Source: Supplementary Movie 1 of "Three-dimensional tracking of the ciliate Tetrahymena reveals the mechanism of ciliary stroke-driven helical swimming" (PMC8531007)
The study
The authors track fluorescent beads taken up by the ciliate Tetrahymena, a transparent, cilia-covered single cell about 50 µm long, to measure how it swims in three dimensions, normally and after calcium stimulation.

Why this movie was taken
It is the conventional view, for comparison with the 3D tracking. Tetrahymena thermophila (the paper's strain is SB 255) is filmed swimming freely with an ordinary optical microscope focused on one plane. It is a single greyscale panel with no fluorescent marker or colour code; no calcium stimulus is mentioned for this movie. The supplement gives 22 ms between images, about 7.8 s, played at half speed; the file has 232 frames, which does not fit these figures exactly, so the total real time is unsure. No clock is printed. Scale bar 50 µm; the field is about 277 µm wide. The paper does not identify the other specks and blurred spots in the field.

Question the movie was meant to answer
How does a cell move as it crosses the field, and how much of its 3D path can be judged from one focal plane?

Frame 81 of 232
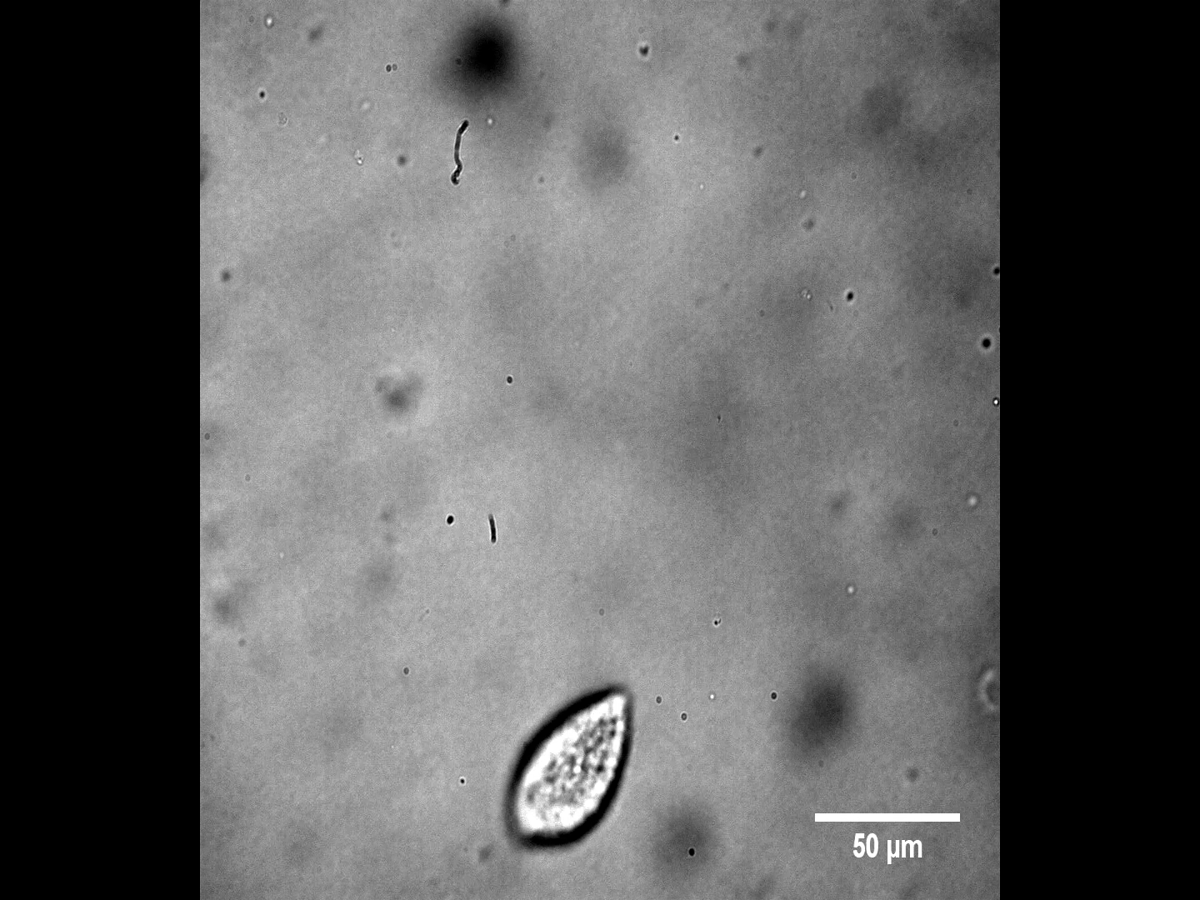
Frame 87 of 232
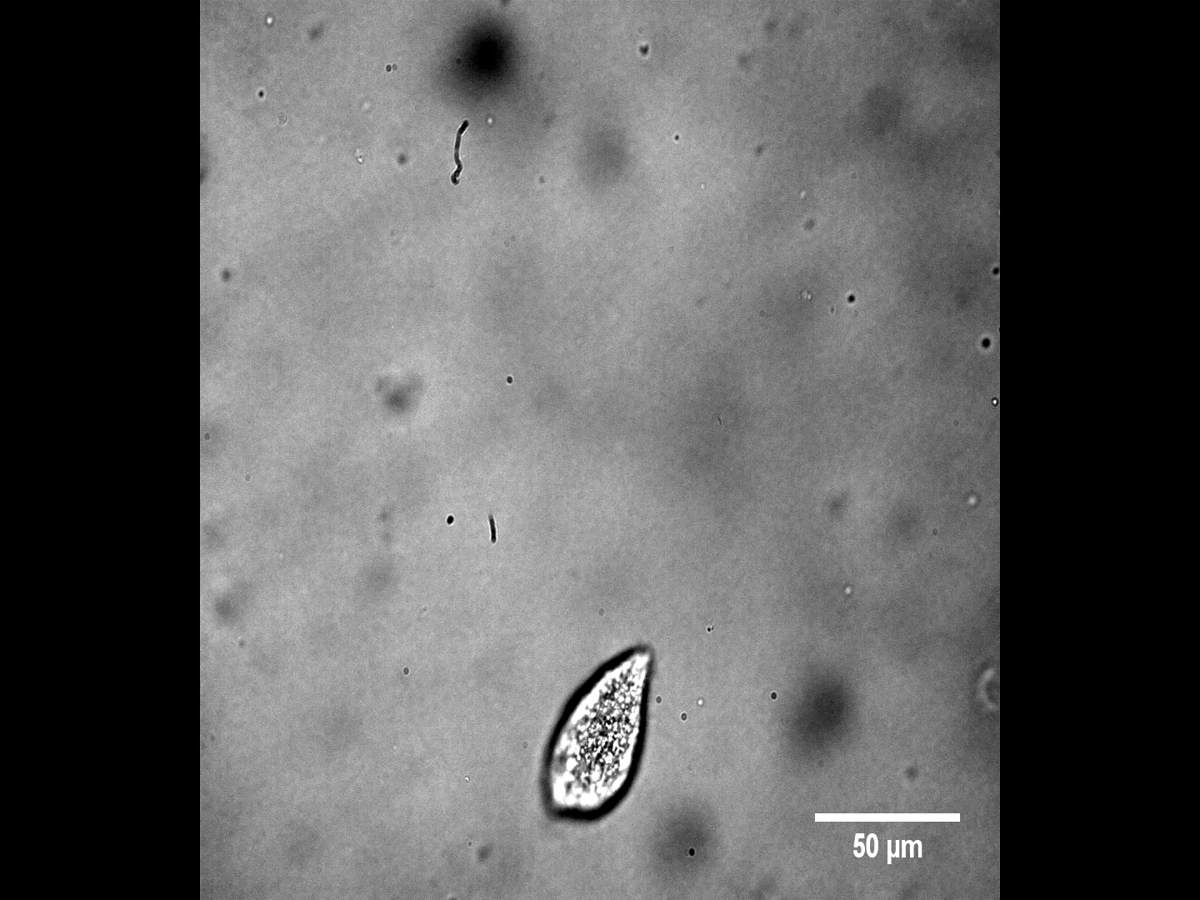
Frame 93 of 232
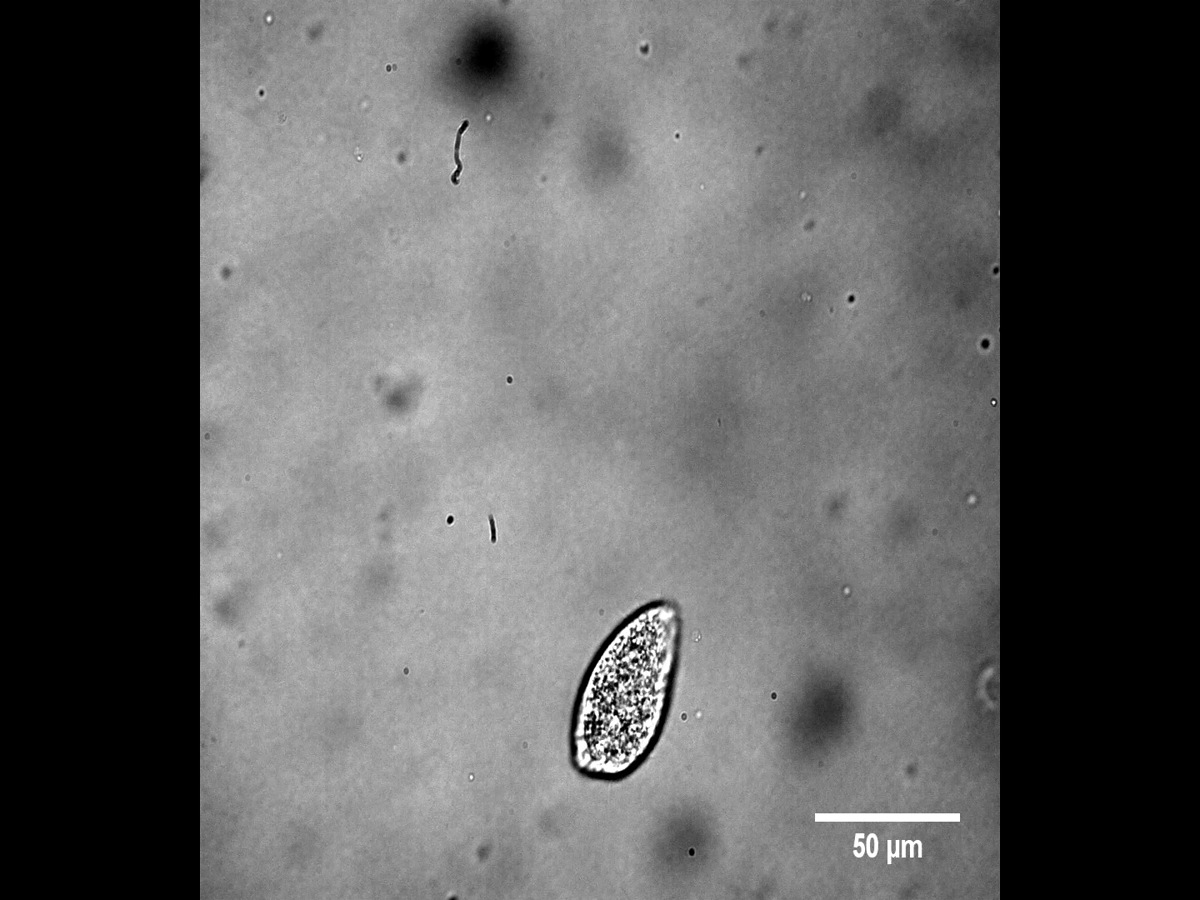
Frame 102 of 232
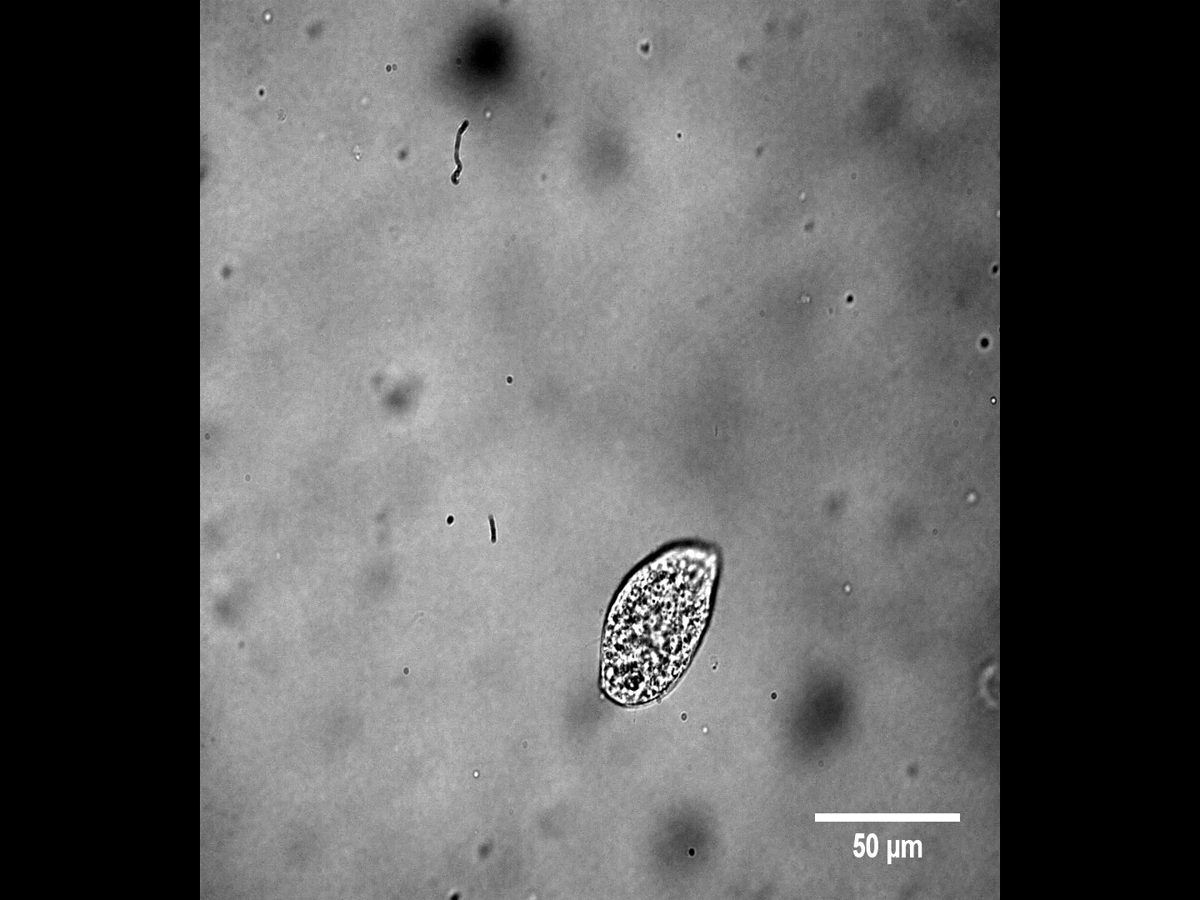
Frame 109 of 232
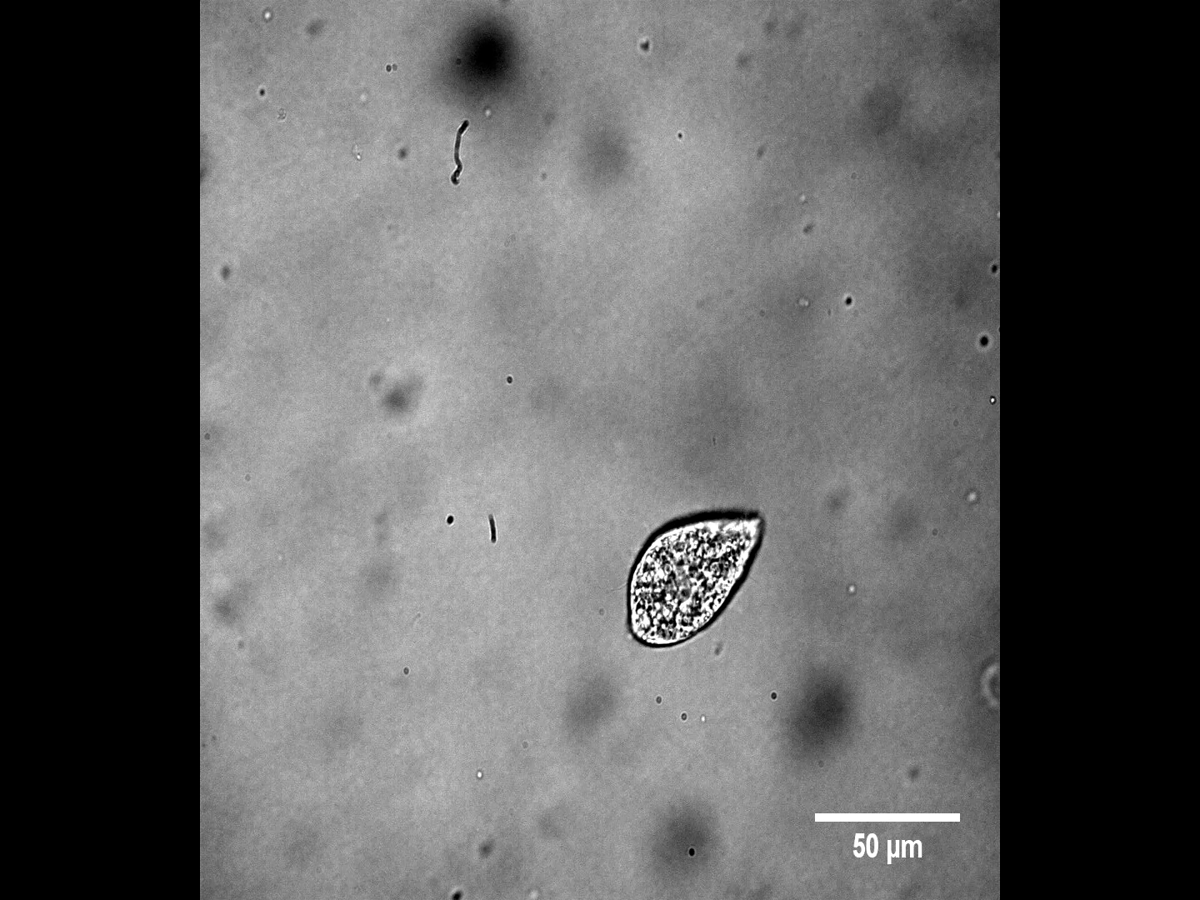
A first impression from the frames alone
The cell seems to slip toward its hollowed, possibly oral, flank while its front turns away from it. Seen: near frames 81-88 and 129-136 the straighter or hollowed flank faces the outer right of the path, the body axis is steeper than the path (so travel is skewed toward that flank) and the front swings the other way. Near 109-113 and 151 the flattened or hollowed profile is on the opposite flank, the axis is now flatter than the path, and the front swings the opposite way. Thus both signs reverse together with the flank. Because inertia is negligible at this scale, the 'path following the body' cannot be a delay from momentum; it should reflect a body-fixed sideways velocity. At about 10 degrees and 75 µm/s this is very roughly 13 µm/s in projection at the stated timing. Classical accounts of Paramecium describe swerving toward the aboral side; this would be the same rule in Tetrahymena, if the hollow is the oral side, which is not resolved.

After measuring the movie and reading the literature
Swimming Tetrahymena's path lags behind its body axis
In the two Tetrahymena cells that could be measured, the body turns first and the track follows a fraction of a roll later, but in the one cell with a clear outline this sideways slip does not keep step with the hollow side of the body.

The tests that would decide the oral-flank idea, a labelled mouth, 3D body orientation and more cells, cannot be run on these films, and the test that could be run came out against it.

A Tetrahymena crosses the field on a corkscrew path. The first reader saw the body point one way while the cell travelled another, and proposed that it slips toward a hollow, perhaps oral, flank while its nose turns away.

Steps alternate about two to one, as if 22 ms images had been thinned. In that time base the cell moves at 86 µm/s, rolls in 1.5 s and advances 126 µm per turn, near the paper's mean pitch of 129 µm.

The kinematic half is real. The body turns first and the path follows 5-7 frames later, with slip opposite to turn (r -0.93 or -0.97), surviving a coarse outline and other smoothing but weaker with another centre (r -0.66). True reversal is clear with the tip axis and marginal with the principal axis, because a constant offset of several degrees, unexplained, lies under the oscillation. The only other measurable Tetrahymena, in Movie 2, shows the same order coarsely (r -0.76 to -0.79): 2 of 2 cells.

The flank half fails. Three of four windows agree by one measure of flatness, only two by a longer one. At frames 143-145 the cell turns right with the right flank still flatter, and over the cycle flank asymmetry is about 120-130 degrees out of phase with slip and turn. At frame 151 slip cannot be measured because the cell touches the edge.

A fixed sideways velocity is a fair description, not a cause. In Movie 1 the tail swings wide around a point 15-20 µm ahead of the centre; there the slip should be much smaller, an inference. In Movie 2 the narrowest point is nearer mid-body, so the wide tail is 1 of 2 cells.

The likeness to Paramecium is not supported: in the authors' film slip and turn mostly share a sign (r +0.76), though that is one cell, about one cycle, and frames 40-88, left out, went the other way. A published Paramecium model puts velocity along the axis, the groove facing the spiral axis.

The source paper does not measure slip, but its two-bead tracks show a constant phase difference, which contains the relation. What is left is a lag measured in two cells in projection: a modest detail of known helical swimming.

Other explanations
1. Slip toward a hollow, possibly oral, flank. For: 3 of 4 windows by one flank measure. Against: wrong phase over the cycle, opposite at 143-145, depends on flank length measured; mouth not seen. About 10%; a fixed relation with the mouth at another roll angle is not excluded.
2. The same rule as Paramecium. Against: slip and turn have the same sign in 1 of 1 Paramecium cell. Limits: about one cycle, noisy, frames before 111 left out of the correlation because of dark blobs; there, frames 40-88 had opposite signs. A published model puts velocity along the axis. About 10%.
3. Outline or focus artefact: contrast inverts near frames 123-129 and the outline swells. Against: lag on both sides of the inversion, with coarse and fine outlines and two axes, and in Movie 2. About 5% for the lag, perhaps 40% for flank details.
4. Stage motion: static debris shifts 0 px over frames 75-145. Fluid flow was not separately measured; steady flow could give the offset but not the oscillation.
5. Nearby wall or slowly curving helix axis: possible source of the offset; height unknown, cannot tell.
6. Momentum delay: excluded by established low-Reynolds physics.

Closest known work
PMC9946239 (opened), nearest outside the source: Paramecium rotation vector tilted about 13 degrees to the oral side, oral groove facing the spiral axis, translation assumed along the body axis. Same: helical swimming by a rotation axis tilted from the body. Differs: no lateral slip, other genus.
PMC8531007 (source, opened): same species, two-bead phase difference plotted; gives no slip or flank.
PMC5832702 (opened): Tetrahymena near walls, model velocity along the orientation vector; no helical slip in passages read.
PMC8187229 and PMC5308837 (abstract openings only): simulated ciliated helical swimmers; shape and helical paths in trypanosomes.
Rossi 2017 on Euglena is known only from a citation; Jennings on Paramecium not read.
Left as new: only the size of the lag in Tetrahymena, from two cells in projection.

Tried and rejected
The first cell mask included the halo and specks and was kept only as a check; an edge-tracing outline replaced it. A broader flank measure was noisy near frame 120. The first Paramecium mask included surrounding flow and was tightened. Counting every frame as 22 ms was rejected because of the alternating steps. The speck check at the left edge cannot separate free particles from static marks. Six searches and two outside papers read gave no axis-to-path lag for Tetrahymena; open papers only. Tests that the claim needs but could not be run: labelled mouth, 3D body orientation, more cells, oral mutants.

